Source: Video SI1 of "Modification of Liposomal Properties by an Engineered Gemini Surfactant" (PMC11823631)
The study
The authors mix a nicotinic-acid-based gemini surfactant (NAGS, two 16-carbon chains and a charged headgroup) into artificial phosphatidylcholine membranes and test its effect on membrane structure and phase behaviour. There are no living cells.

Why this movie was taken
It belongs to the microscopy of giant unilamellar vesicles made of the lipid DMPC (14-carbon chains) with 30 mol % NAGS. Vesicles were grown hot by electroformation in sucrose solution, then watched on the stage as they cooled towards room temperature. The text suggests about 30 °C here, but no temperature is printed. The membrane carries 2 mol % DiI-C12, a fluorescent dye that prefers disordered lipid regions, so grey level reports dye distribution. Single-panel, greyscale epifluorescence; clock printed from 0 to 65 s, about 0.2 s between distinct frames. Scale bar 25 µm.

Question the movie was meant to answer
How is the dye distributed over the membrane, and does that pattern move or change over time?

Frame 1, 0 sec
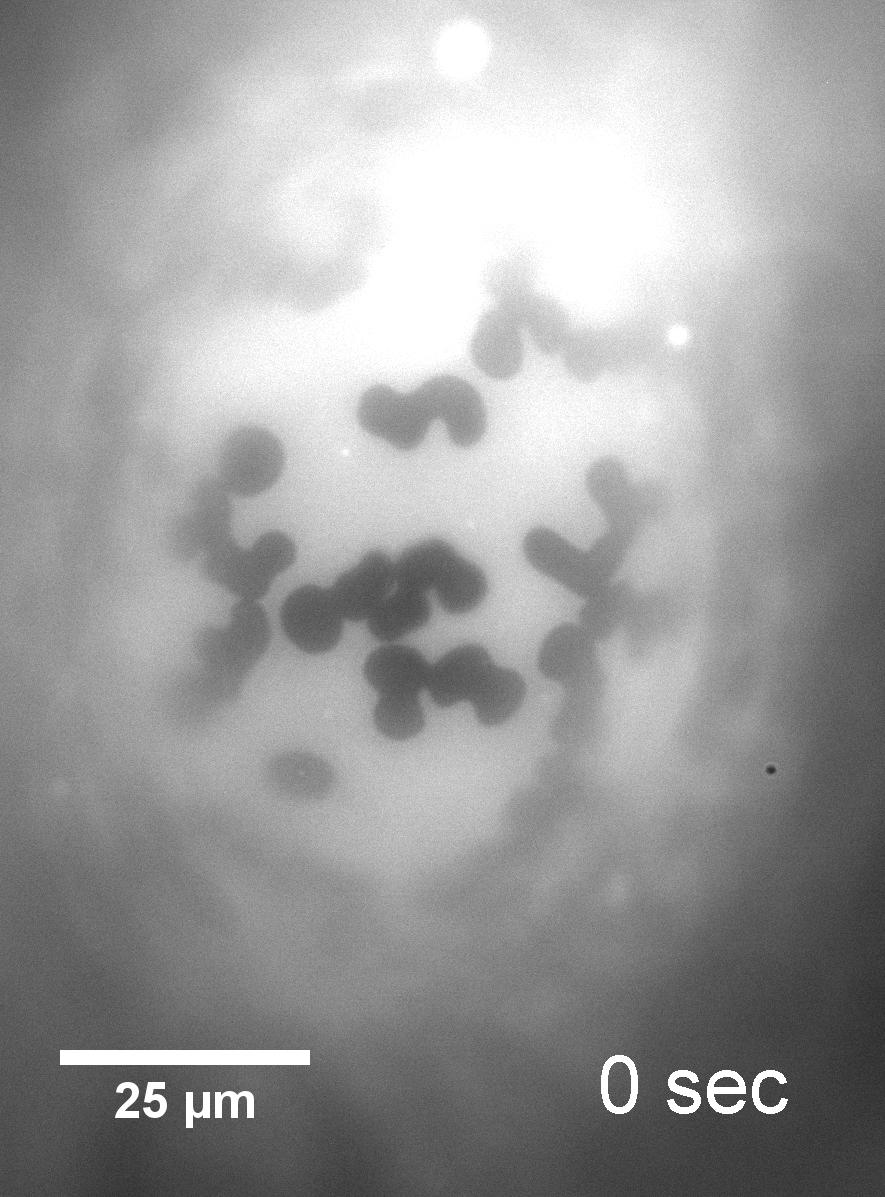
This is a single artificial membrane, a giant vesicle whose bilayer mixes DMPC with 30 mol % NAGS. Pure DMPC melts near 24 °C, so when hot the lipids should mix as one fluid. On cooling, lipids that pack well can condense into ordered patches, and the longer 16-carbon chains of NAGS probably favour this above DMPC's own melting point. DiI-C12 is squeezed out of tightly packed lipid, so it reports where the membrane stays disordered. The movie tests whether such patches move, merge or grow.

The membrane has already separated at time zero: a continuous dye-rich phase surrounds many dye-poor domains, sharp on the surface in focus and blurred where the vesicle curves away. Single lobes are roughly 5–7 µm across, and many are joined into bent chains and branched clusters, while a few stand alone as discs or ovals. Freely flowing liquid domains would normally fuse and relax into circles under line tension, so these retained necks and notches suggest stiff, gel-like domains that stick without coalescing. They are probably NAGS-enriched, but the dye shows packing, not composition. One frame cannot exclude slow fusion caught midway. The intense glow at one side probably comes from out-of-focus, dye-rich lipid, not from local phase behaviour.

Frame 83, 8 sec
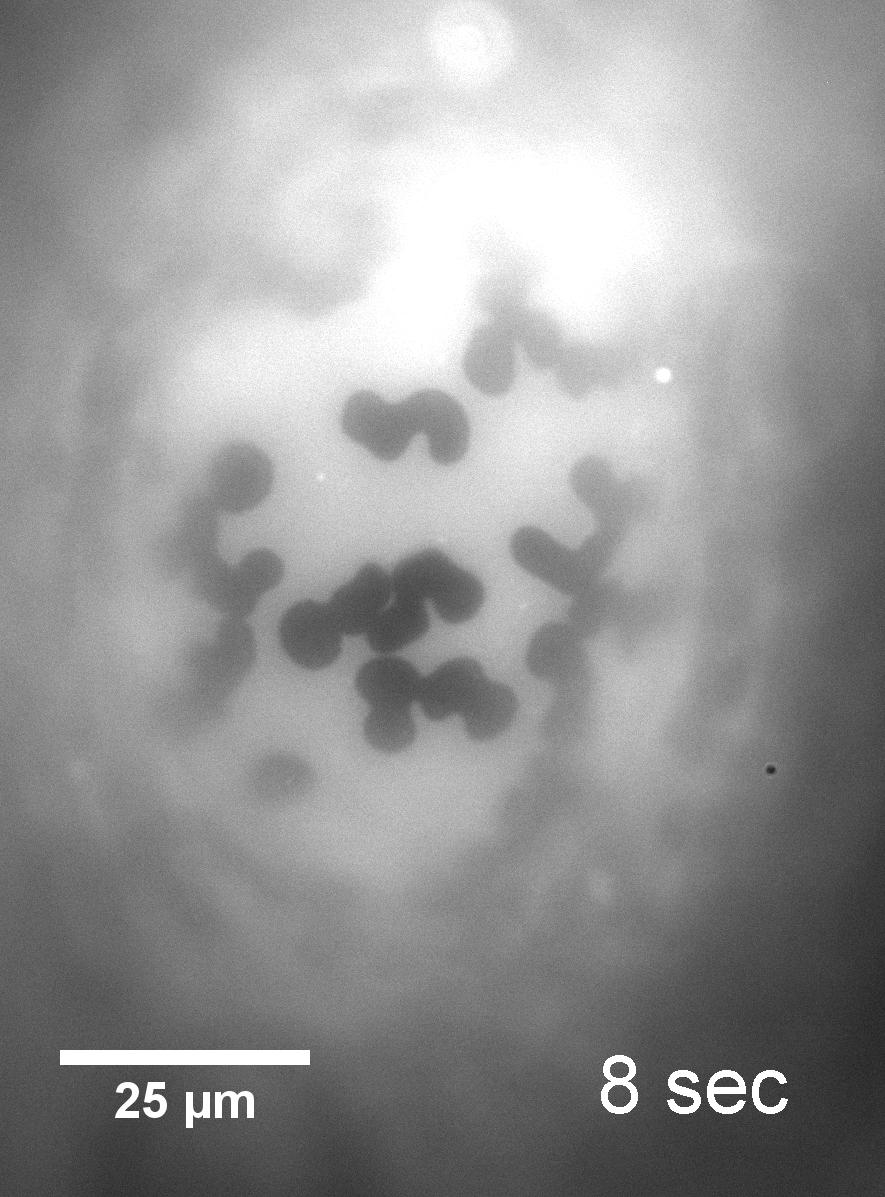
The dye-poor domains keep their irregular outlines while being carried around on the membrane, which is how solid-like patches in a fluid sheet should behave. Over 8 s most bent chains and branched clusters shift about 1–2 µm in a similar direction, so much of this is probably drift or slight rotation of the whole vesicle. The upper bent chain also turns by about 7° on its own, and the central cluster lags its neighbours by roughly 1 µm, narrowing the gap on one side and widening it on the other. The clusters are therefore not locked into one rigid network.

The central cluster and the one below it are close neighbours but not yet joined: a thin strip of dye-rich lipid, at the limit of resolution, still runs between them. No lobes visibly fuse, separate or grow, and the necks, notches and small dye-rich pocket in the central cluster persist. In other membranes line tension drives fluid domains to coalesce, whereas solid ones hold a fixed shape (PMC11358708), so this weakens the slow-fusion alternative, although a very viscous liquid phase remains possible. Small bright specks jiggle relative to the domains, suggesting a fluid dye-rich phase if they sit in the membrane, but they could be free in solution.

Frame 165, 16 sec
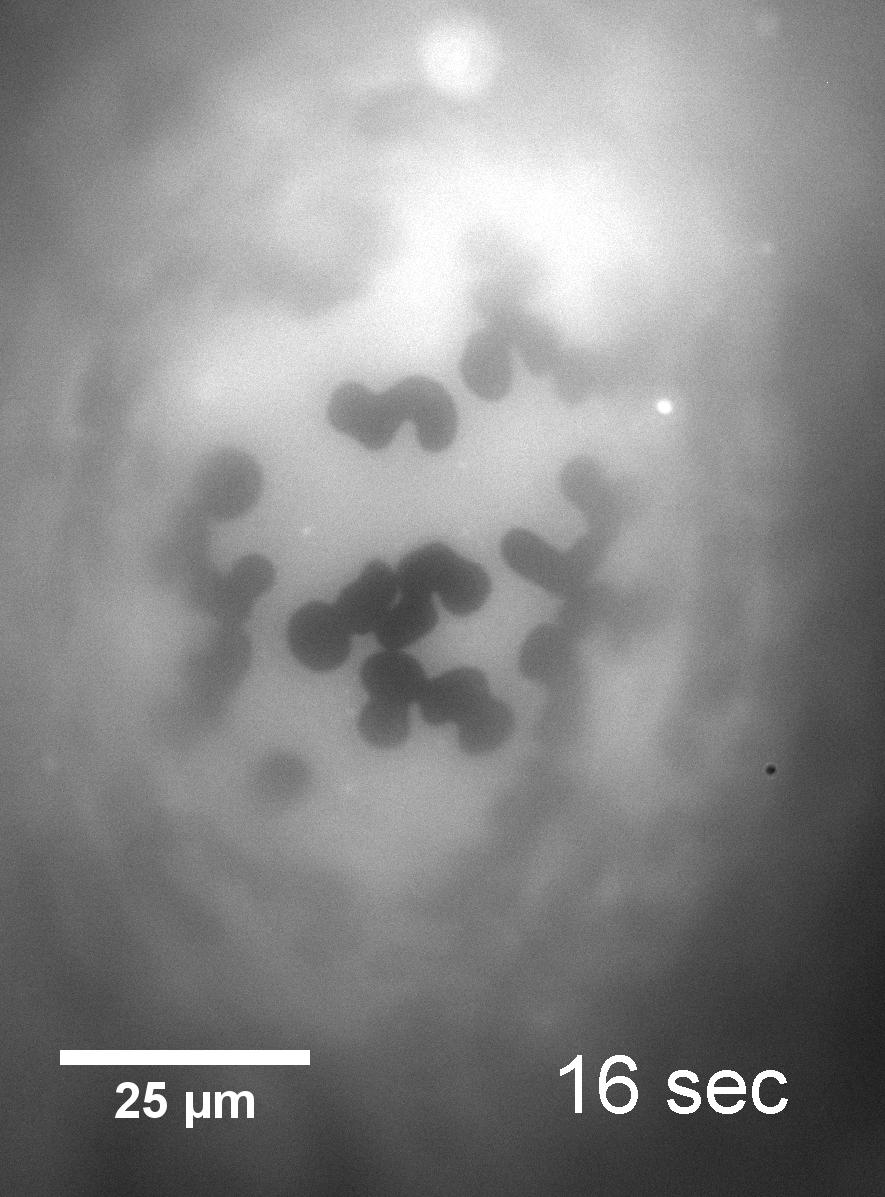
The two central clusters now meet. The thin dye-rich strip that separated them at 8 s vanishes at one narrow point by about 10–11 s, leaving either direct contact or a film too thin to resolve. As the strip closes, the lower cluster swings by about 12° about that point, mostly between 9 and 14 s, and its partner turns about 3° the opposite way. All lobes swing with their necks and notches intact. Such rigid turning supports gel-like, well-packed domains in a sheet that yields around them, because liquid domains would be expected to merge and round up. The junction must be loose enough at first to pivot or roll, so it may be a small hinge-like bond or mere abutment.

The fluid, dye-rich phase also lets neighbours slide independently, so drift or rotation of the whole vesicle can no longer explain most of the motion. The upper bent chain moves about 1–2 µm one way, while the central cluster moves about 0.6 µm roughly the opposite way sideways, closing on the branched domain on one side and opening a gap on the other. Thermal motion, weak membrane flow, or both could drive this. No domain clearly grows, divides or dissolves.

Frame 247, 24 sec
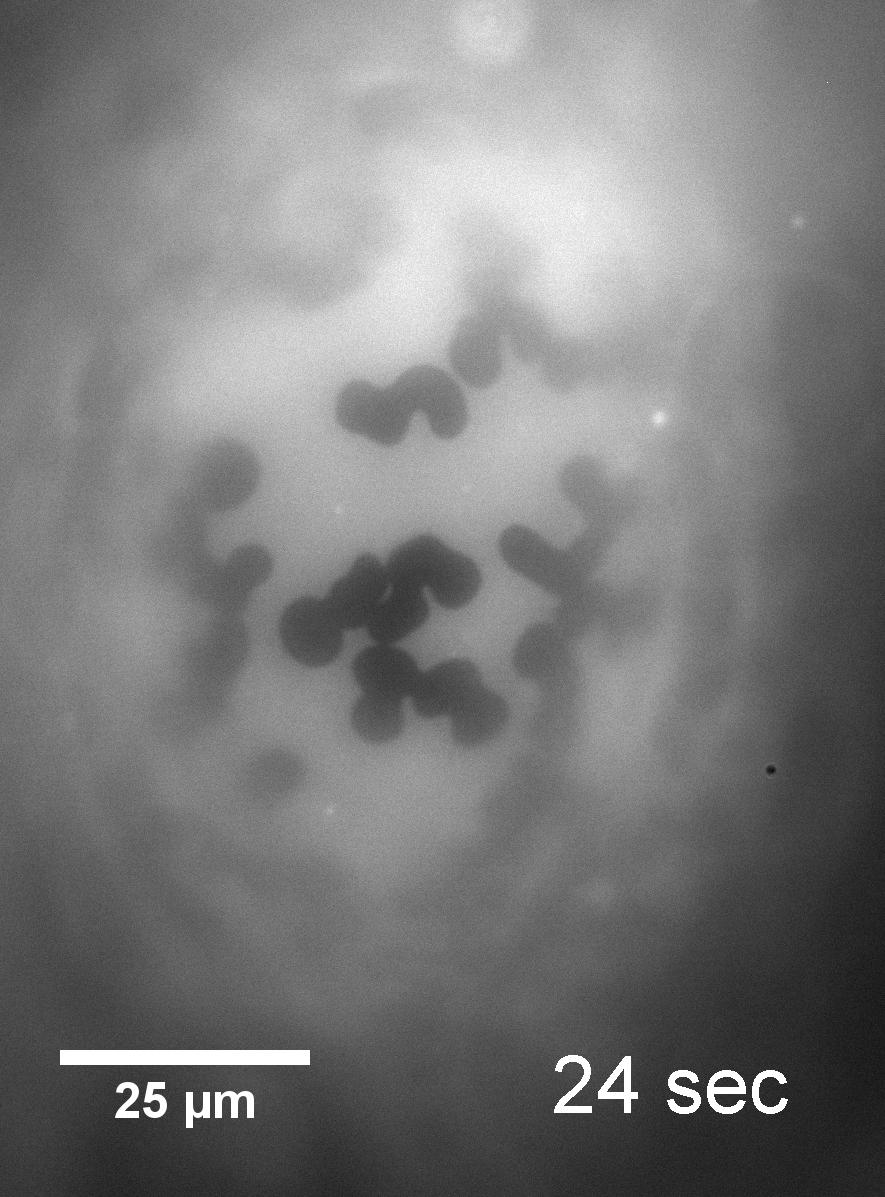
The fluid, dye-rich phase is still letting neighbouring domains slide past one another, but the two central clusters now travel as a pair. They move together about 1 µm with little further turning, keeping their contact point, notches and dye-rich pocket. This fits an adhering junction slightly better than chance abutment, though much of the shift is drift shared with the side domains.

The upper bent chain moves about 1 µm in a different direction and swings by about 9°, while the branched domain above it slides toward it. The gap between them shrinks from about 1.8 to 0.7 µm, with a thin dye-rich strip still visible, so this is a near-encounter that will test whether such domains stick or fuse. No lobe rounds up, grows or splits, again favouring gel-like domains.

The vesicle dims gradually while its domain pattern persists, probably through DiI bleaching rather than repartitioning. The bright side speck blurs while nearby domains do not, so it may be off the membrane and is weak evidence for fluidity.

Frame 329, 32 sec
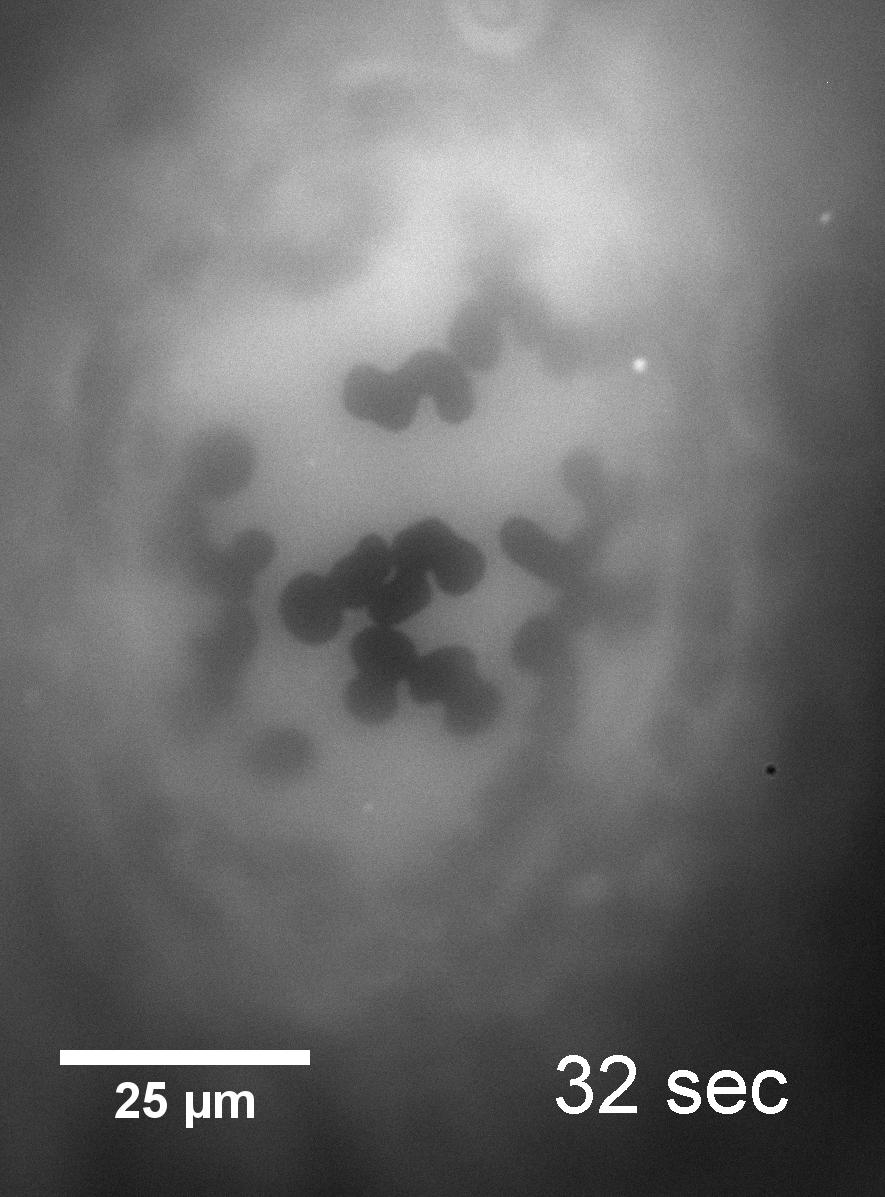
The upper bent chain now reaches the branched domain above it. Their gap closes to an apparent contact that lasts to 32 s, although the branched lobe is blurred and could hide a thin strip of dye-rich lipid. Neither edge has rounded and no broad neck has formed, so the domains may be adhering or merely abutting. Gel-like domains should keep this notch, but only seconds have passed.

Most other movement is collective. Nearly all domains drift about 1–2 µm the same way, more on one flank than the other, which suggests whole-vesicle drift plus a turn of a few degrees. The chain closes sideways by somewhat under 1 µm on its partner, so local sliding continues. The central pair keeps its hinge, notches and dye-rich pocket, strengthening the case for adhesion.

The bright specks wander several micrometres independently while the domains keep their form. This fits tracers in fluid lipid or particles in solution. No domain grows or dissolves, so the phase boundary looks stable over this interval.

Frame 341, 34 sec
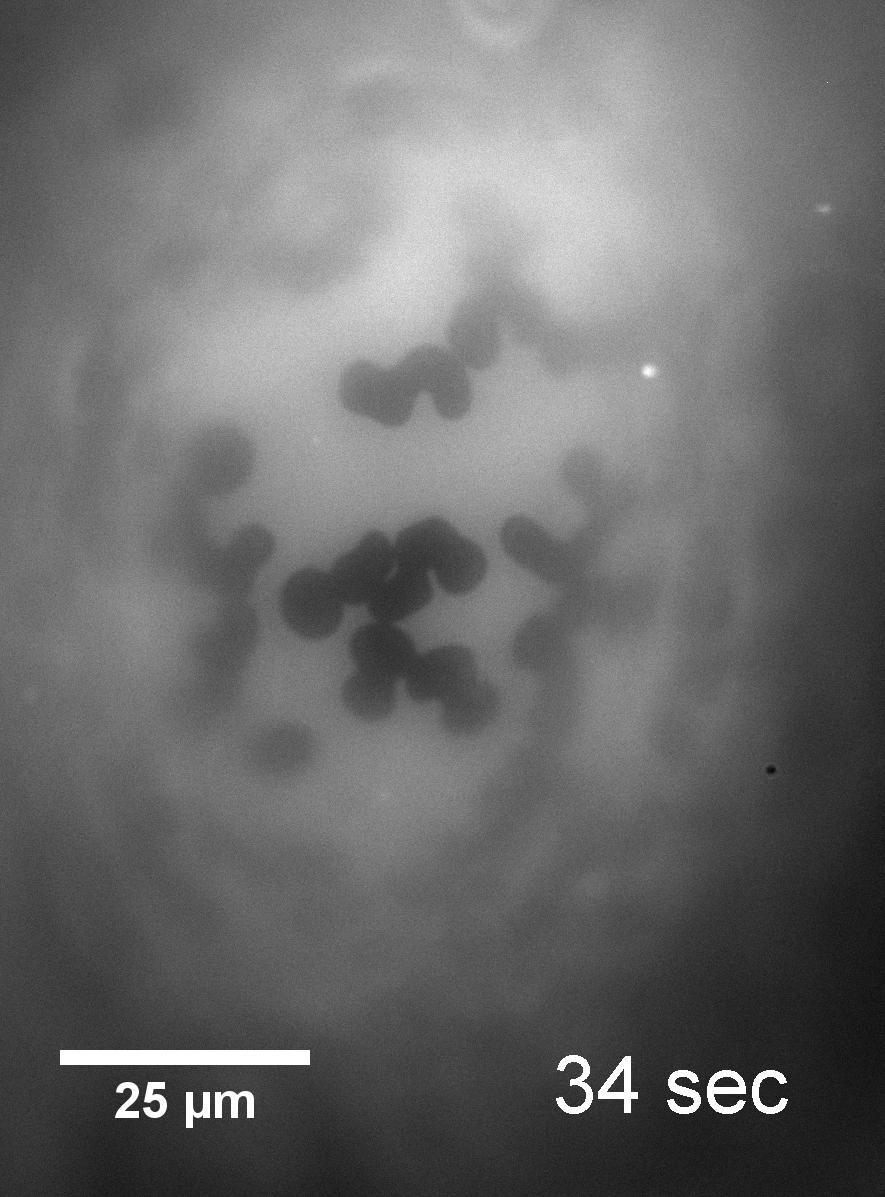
The domains barely rearrange in just over a second. The vesicle carries nearly all of them in the same general direction, by about 0.3–0.5 µm in the middle and on one flank but only about 0.1 µm on the other. Most of the displacement is therefore probably drift of the whole membrane with a slight turn, rather than domains sliding past one another.

The upper chain and the branched domain stay in apparent contact and move together, with the notch between them still open and no broad neck. This modestly favours adhesion over a passing touch, although shared drift would keep two abutting domains together just as well. The central pair also keeps its hinge-like junction and lobed outlines. Continued resistance to rounding fits gel-like domains, but so short an interval adds little against a very viscous liquid.

The bright specks jitter independently, and a faint one below the central pair moves about 2 µm while the neighbouring domains shift far less. Its surroundings are therefore fluid, whether membrane or solution. No domain clearly grows, dissolves or exchanges dye with the surrounding phase.

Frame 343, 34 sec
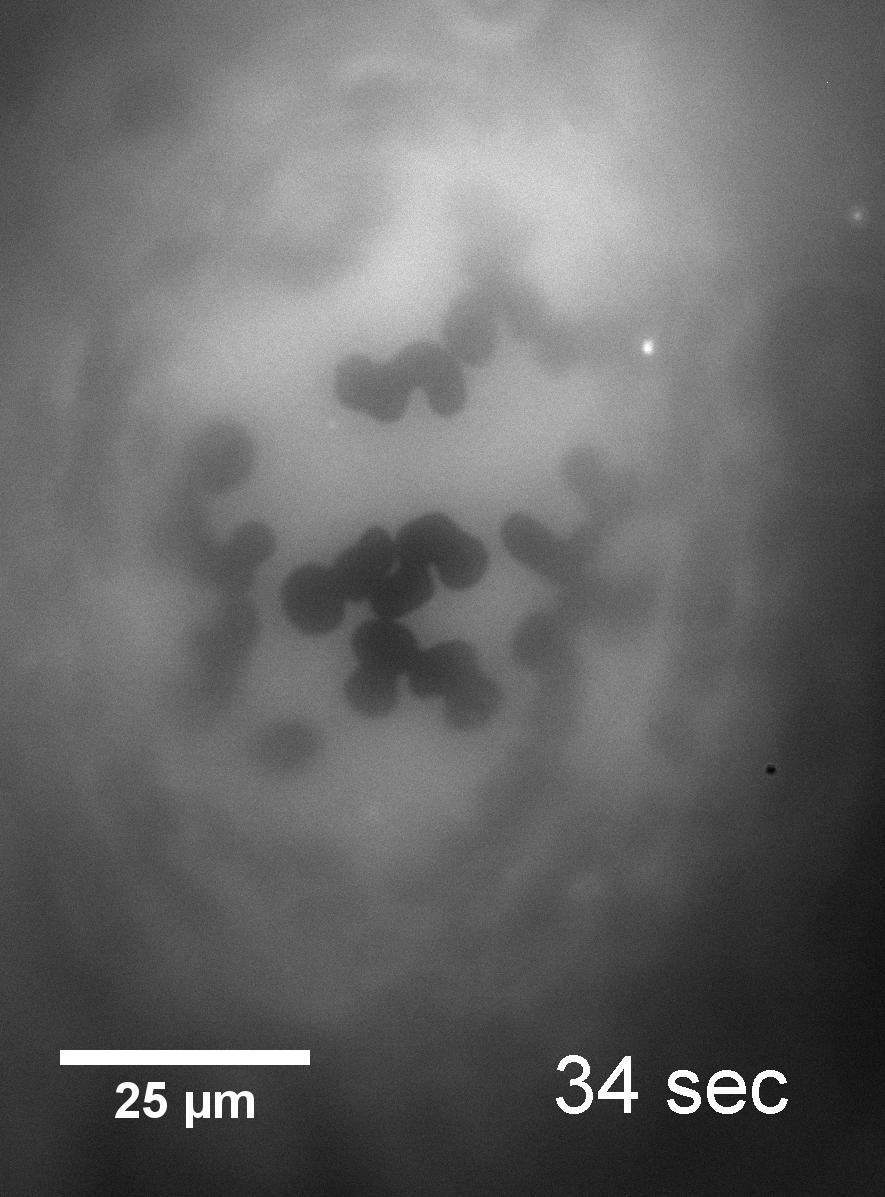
The domains make a larger step here than the clock allows, most likely because about 3 s of recording is missing. The printed clock advances only 0.2 s, yet the vesicle loses about 4% of its brightness at once, roughly 15 times the usual bleaching per image, and keeps fading from that lower level. The movement is therefore probably several seconds of ordinary drift and sliding, not a sudden jump.

All domains share a forward drift, about 0.3–0.4 µm in the middle and about 0.2 µm on one flank. On top of this, the upper chain and the branched domain both shift about 0.4–0.5 µm sideways together, while the central pair and the lone disc shift about 0.2–0.5 µm the other way. Whole-vesicle drift alone does not fit this, and weak shear flow in the fluid phase is a likely addition. Moving together favours adhesion of the upper two, although shear could also carry two merely abutting neighbours.

The notch between the upper domains stays open, and the central pair keeps its hinge, lobes and dye-rich pocket, so no coalescence is visible. The bright side speck moves about 2.4 µm, which also suits a few seconds of its usual wandering. It still cannot be placed in membrane or solution.

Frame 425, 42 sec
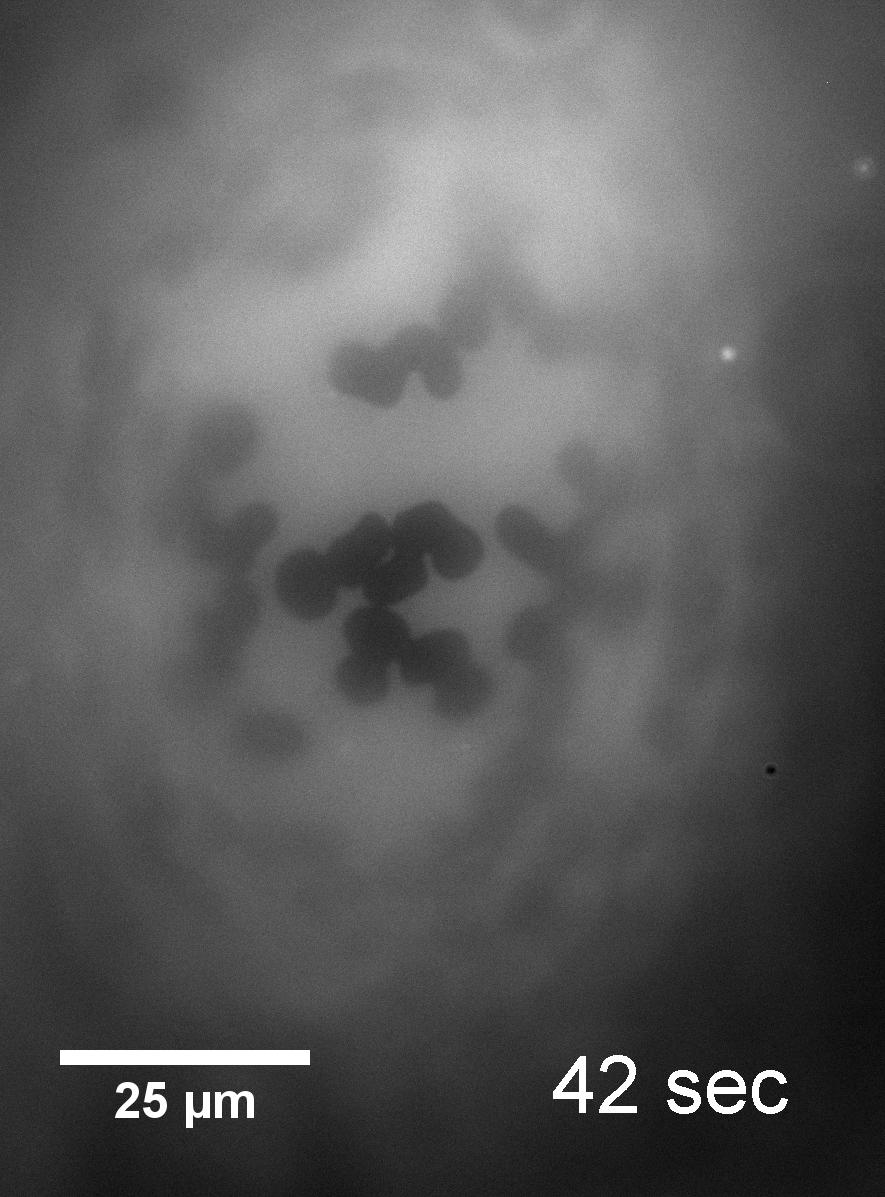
The vesicle now moves as nearly one body, carrying its domains with little mutual rearrangement. Over 8 s the clusters drift about 1–2 µm in broadly the same direction. One flank moves roughly twice as far as the other, and the lone disc below the central pair moves farther sideways than the upper chain. Together these differences fit whole-vesicle drift plus a turn of about 2–3°, so the earlier local sliding has largely paused.

The upper chain and branched domain stay in apparent contact with their notch open, though the branched lobe has blurred further. Shared motion adds little evidence for adhesion. The central pair keeps its hinge, lobes and dye-rich pocket, so resistance to rounding now spans 42 s, again favouring gel-like domains.

The bright side speck travels steadily about 8 µm away from the domains, blurring as it goes. That persistence looks more like flow, probably in the solution, than the purely diffusive motion suggested earlier.

